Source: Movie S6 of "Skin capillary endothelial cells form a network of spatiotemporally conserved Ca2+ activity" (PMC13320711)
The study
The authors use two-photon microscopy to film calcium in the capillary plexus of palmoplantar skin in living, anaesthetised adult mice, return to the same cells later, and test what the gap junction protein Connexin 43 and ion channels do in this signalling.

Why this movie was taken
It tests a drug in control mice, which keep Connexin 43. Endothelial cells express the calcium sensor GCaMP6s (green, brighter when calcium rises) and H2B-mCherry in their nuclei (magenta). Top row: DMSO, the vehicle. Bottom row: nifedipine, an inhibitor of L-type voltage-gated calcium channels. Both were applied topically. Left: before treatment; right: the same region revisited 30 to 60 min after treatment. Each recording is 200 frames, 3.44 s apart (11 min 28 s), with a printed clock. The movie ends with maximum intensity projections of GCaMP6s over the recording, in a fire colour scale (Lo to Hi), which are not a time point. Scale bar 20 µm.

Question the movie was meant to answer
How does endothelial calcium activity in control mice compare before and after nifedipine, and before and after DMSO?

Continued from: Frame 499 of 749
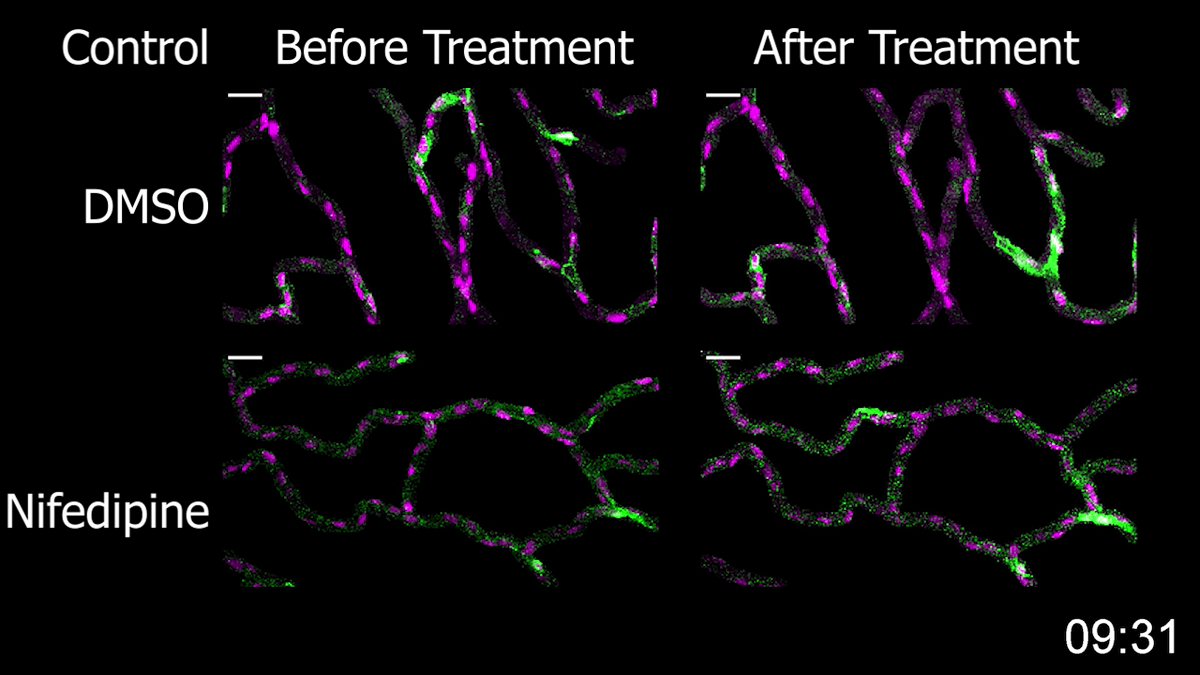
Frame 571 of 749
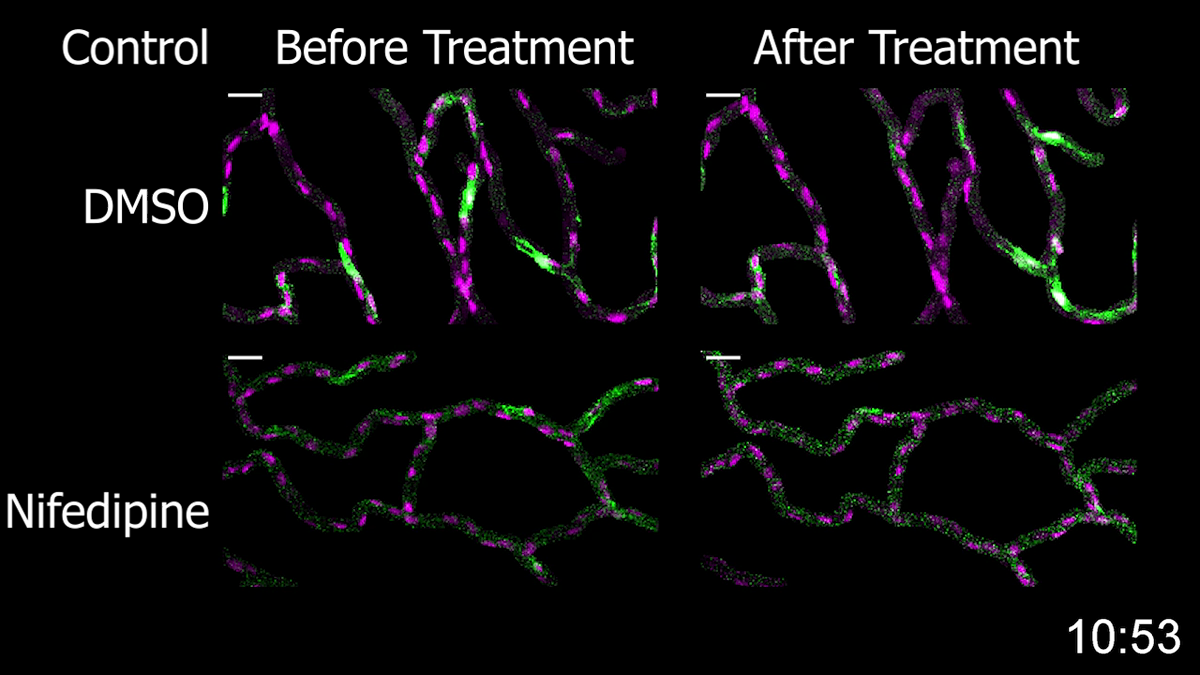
After DMSO, the left-limb cell at the right-hand branch point holds a plateau from 09:31 for over a minute, while its partners come and go. The upper vessel fades by 09:58, the lower vessel rises briefly at 09:44, and the cell just below the junction is high at 10:53. If these cells are coupled through Connexin 43, one raised cell still does not hold its neighbours up, so their own release and clearance probably set duration. Before DMSO, the left limb refires by 10:53 with both neighbours dim, and the inner-vessel cell fires at 09:58 and again at 10:53.

After nifedipine, the right-hand junction falls within 13 s. The upper-vessel cell waxes again, extending along the bend at 10:12, as the lower cross-link brightens; its signal lies midway along by 10:39, then fades, opposite to the earlier downward sequence. The region is nearly quiet at 10:53, but drug-free lulls occurred too.

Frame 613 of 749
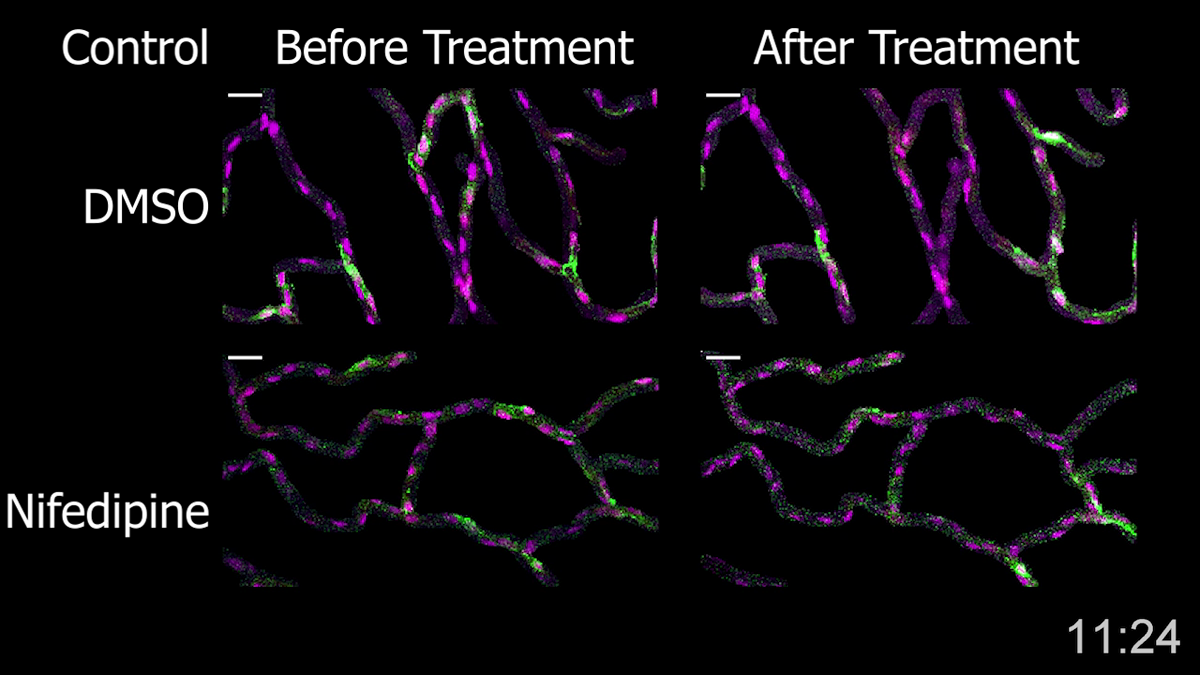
Before nifedipine, calcium rises appear one after another along the right-hand side of the plexus, but only the last step joins neighbouring stretches. The upper right branch is high at 10:53 and fades as the vessel leading to the right-hand junction rises at 11:00. By 11:04 the junction and its outgoing limb are high, and by 11:17 the stretch is dim. The segment between the branch and that vessel is still low at 11:00 and brightens only slightly afterwards, so the first step looks like separate firing, while the spread across the junction within about 4 s could be Connexin 43-assisted.

Before DMSO, the left-limb plateau collapses by 11:17 as a cell outlining the right-hand branch point rises with the vessel below, another possible handoff. After DMSO, the left limb and lower vessel decay while the side-branch cell stays high.

After nifedipine, the near-quiet spell ends: the right-hand junction and its limb flare by 11:17, and the lower branch is high at 11:24. The lull was therefore reversible, not accumulating block. Live recording ends at 11:24; the last faint tint is the fade into the projections.

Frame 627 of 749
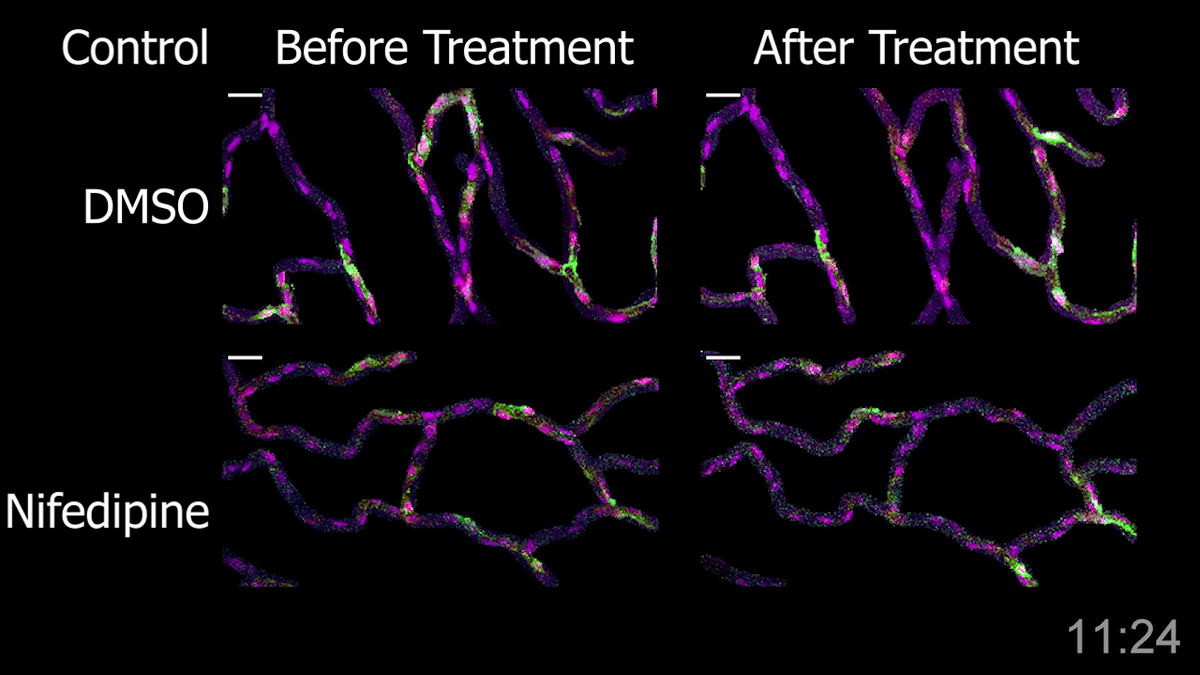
The endothelial cells show no new calcium event here: the clock stays at 11:24 while the last live view dissolves into the projections, so the warmer tint spreading along the vessels is not a calcium rise.

The held final moment still shows where signalling stood. After nifedipine, cells at the right-hand junction and in the lower branch are high, and the lower branch is also high at the end of its pre-drug recording. In the DMSO region, the cell at the left-hand branch point and cells around the right-hand branch point are raised in both sessions. This fits the idea that some cells or sites are persistently prone to fire, perhaps through their store release machinery or local flow, although one shared instant could be chance. The loop apex, high before DMSO, is quiet after it, so individual sites can differ between sessions without nifedipine. A fair drug comparison therefore needs activity summed over the whole recording.

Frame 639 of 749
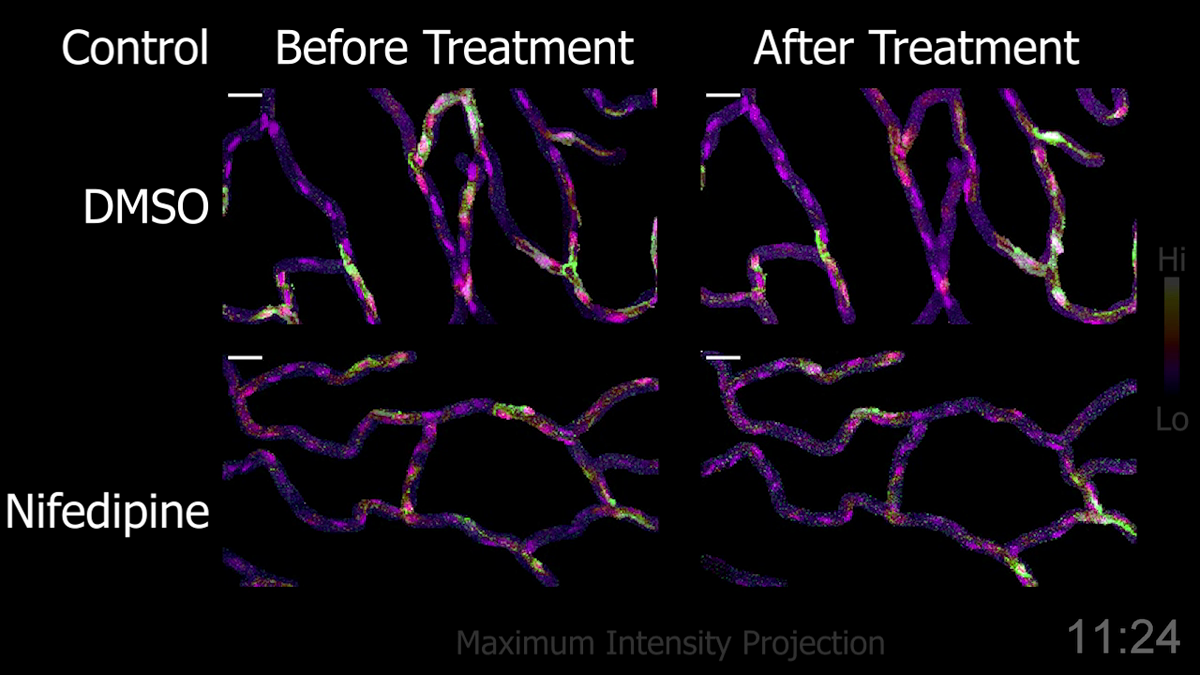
The endothelial cells show no new calcium event: the clock stays at 11:24 and the held last moment is still blending into the projections, so small shifts in brightness along the vessels are not calcium changes.

The maximum projections now being introduced will show the highest GCaMP6s signal reached at each point during a recording. They can reveal which cells fired at least once, including those quiet at 11:24, but a single brief spike can look the same as repeated firing or a long plateau. I said a fair comparison needs activity summed over the recording. A maximum projection is not that sum, so it can test whether nifedipine abolished or shrank peaks, whereas a change in frequency or duration would need each cell's trace. With the live view still mixed in, the regions cannot yet be compared.

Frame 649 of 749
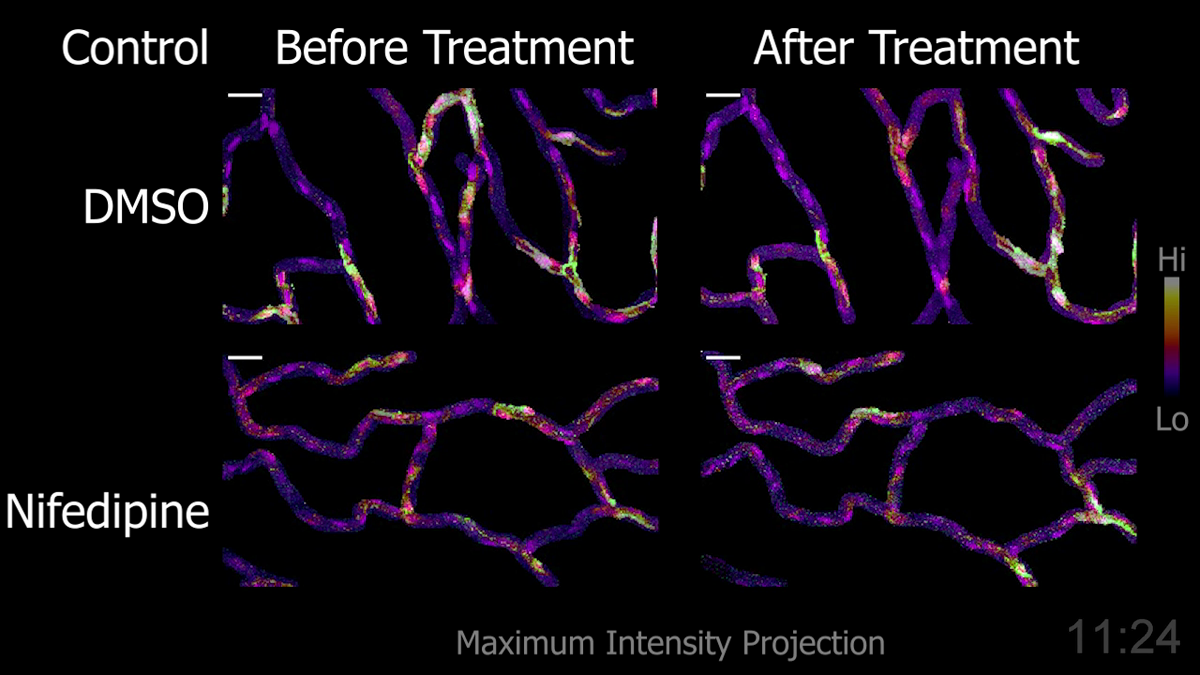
The endothelial cells show no new calcium event: the clock is fading at 11:24 and the projections are still mixed with the last live view, so the pattern is provisional.

What shows through begins to record where cells fired. After nifedipine, the upper-vessel cell near the cross-link, the right-hand junction and the lower branch all carry strong signal, matching their earlier flares and supporting the view that large rises do not require L-type entry, if the block is effective. Signal is weaker than before the drug along the upper right branch and the upper vessel beyond the cross-link, which could mean fewer cells were recruited there. However, the central loop and inner vessel are also weaker after DMSO, while the right-hand branch point stays strong. Local loss therefore also occurs with vehicle, probably because cells shift between active and quiet periods, and cannot by itself be assigned to nifedipine.

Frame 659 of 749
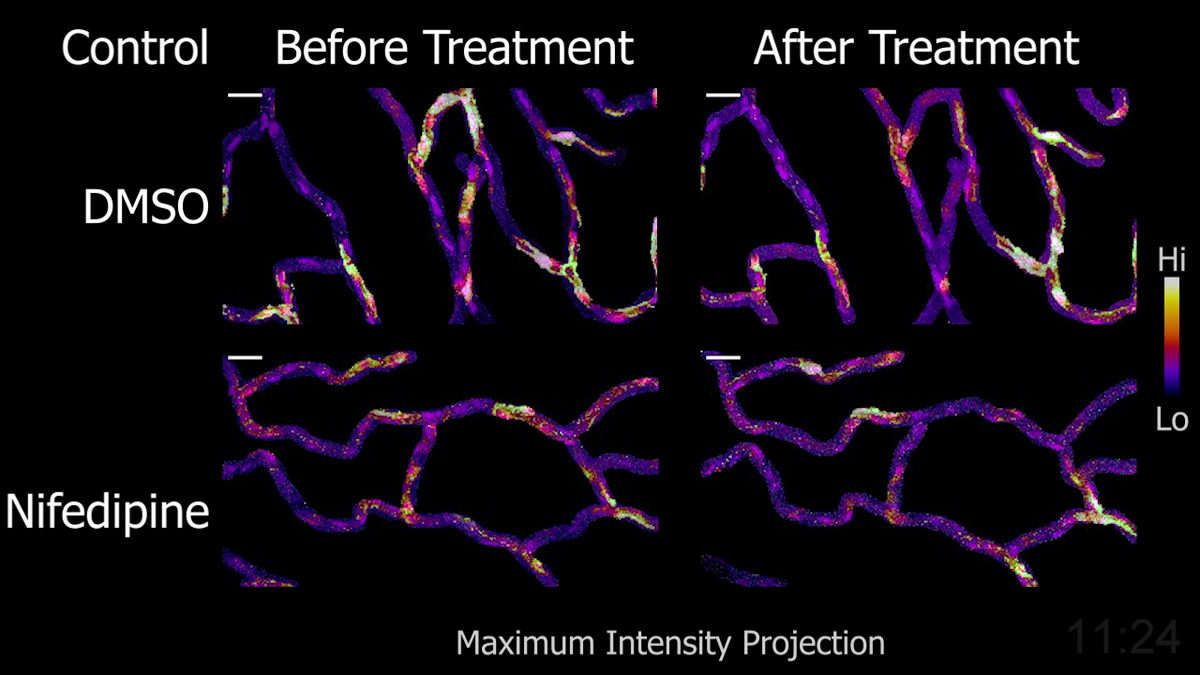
The endothelial cells show no new calcium event. The clock has almost faded, but about two-fifths of the image is still the last live view, so sites that were high at 11:24 look stronger than their recorded peaks alone would make them. What emerges is a redistribution of peak calcium among cells rather than a general loss under nifedipine. The upper-vessel cell near the cross-link, the right-hand junction and the lower branch reach peaks after the drug at least as high as before. In the uppermost vessel the strongest peak lies in a different stretch, probably a neighbouring cell, while the stretch beyond the cross-link has dropped out.

Vehicle gives a similar turnover: the loop and inner vessel decline after DMSO, while the far end of the side branch and the vessel above the right-hand branch point strengthen. Some sites thus keep firing over tens of minutes while others change. If block is effective, L-type entry is not needed for large peaks. A modest change in frequency, duration or number of recruited cells remains untested by these projections.

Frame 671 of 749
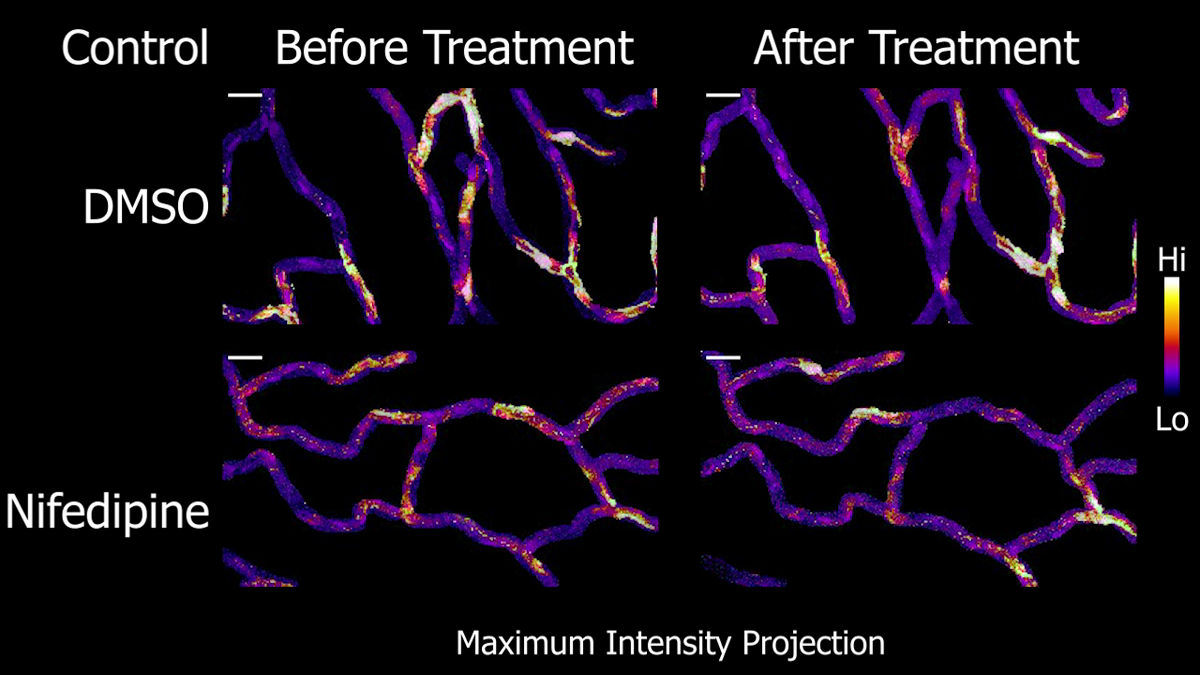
The endothelial cells add no new calcium event here. The clock is gone, but roughly a third of the last live view is still blended in, so the brightest sites cannot yet be ranked. The pattern of peaks is already clear, and it supports the redistribution described before.

Even over more than 11 minutes, high peaks stay restricted to certain cells or stretches, while adjoining vessel remains low in all four recordings. Intact Connexin 43 therefore does not carry large rises through the whole plexus. Probably each cell's store release and excitability decide whether a neighbour's signal is amplified or dies out.

After nifedipine, the right-hand junction, lower branch and upper-vessel cell still reach high peaks, although the cross-link, like the upper right branch, peaks lower than before. Vehicle also leaves some vessels lower, so this is not clearly a drug effect. The strongest sites approach the top of the scale, which limits ranking of their peaks.

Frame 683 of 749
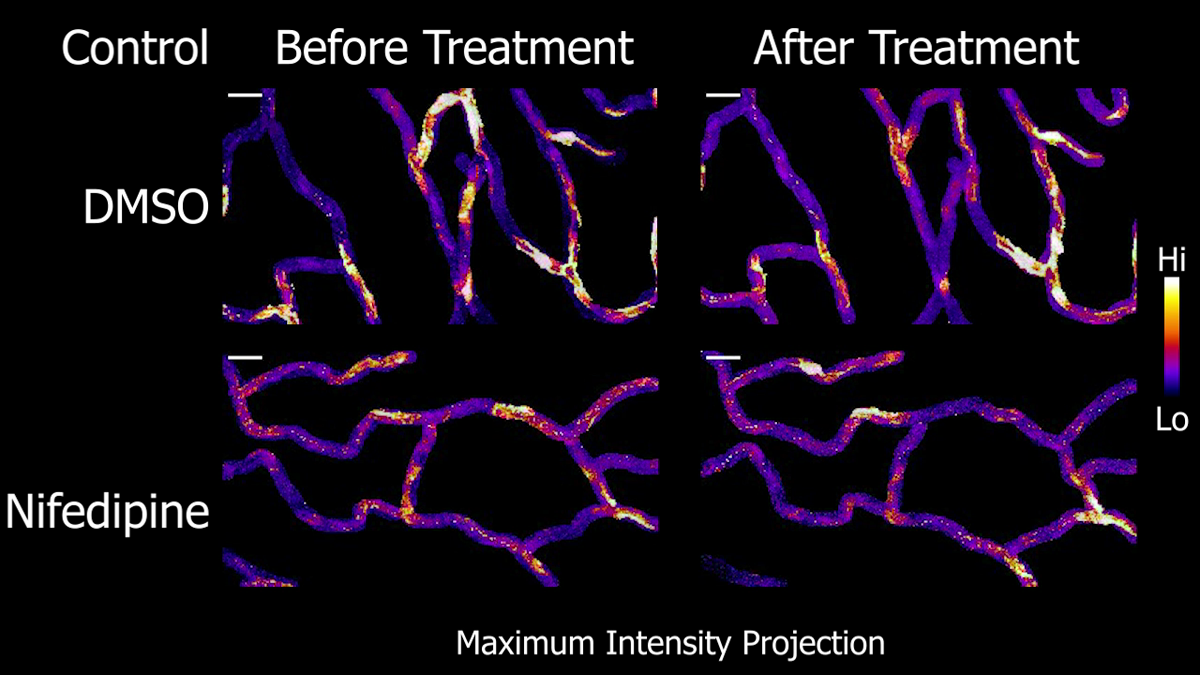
The endothelial cells show no new calcium event: about a fifth of the last live view is still fading out, so the slight brightening of the peaks over this interval is not a calcium change.

The projections do show how finely large rises are confined. Before nifedipine, the strong peak in the upper vessel beyond the cross-link runs along one wall while the opposite wall stays lower. After it, the peak near the cross-link is a similar elongated strip that stops short of the junction. These strips probably follow single flattened cells or parts of them, so even cells sharing a tube's circumference need not peak together despite intact Connexin 43. Scattered bright specks may be noise kept by the maximum and should not be counted as events.

For the question asked, neither nifedipine nor DMSO abolishes high peaks, and both leave some sites stronger and others weaker. That argues against a major L-type requirement, if the block is effective, but one region per treatment cannot exclude a modest effect.

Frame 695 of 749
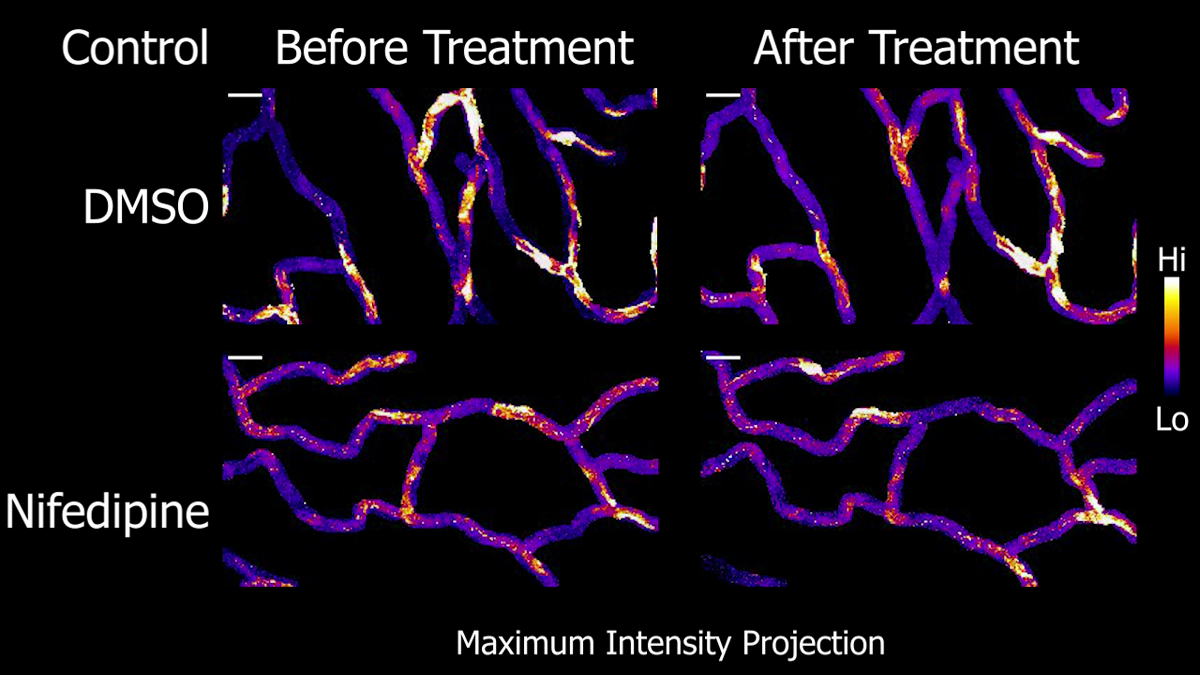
The endothelial cells show no new calcium event. Less than a tenth of the last live view remains, so the earlier reading stands: high peaks persist after both treatments, at partly different sites.

One apparent loss needs care. The short vessel at the lower left edge of the nifedipine region carries moderate peaks before the drug but is uniformly faint afterwards. Its cells may have stayed quiet, but the segment's outline also differs between sessions, so it may simply lie partly out of the focal plane, and it should not be counted as block. Conversely, the long left-hand vessel of the DMSO region has a slightly higher floor after vehicle without any strong local peak along its upper stretch. That could be a small, diffuse rise in calcium, but a change in imaging depth or noise would look the same, so it is not evidence of new firing.

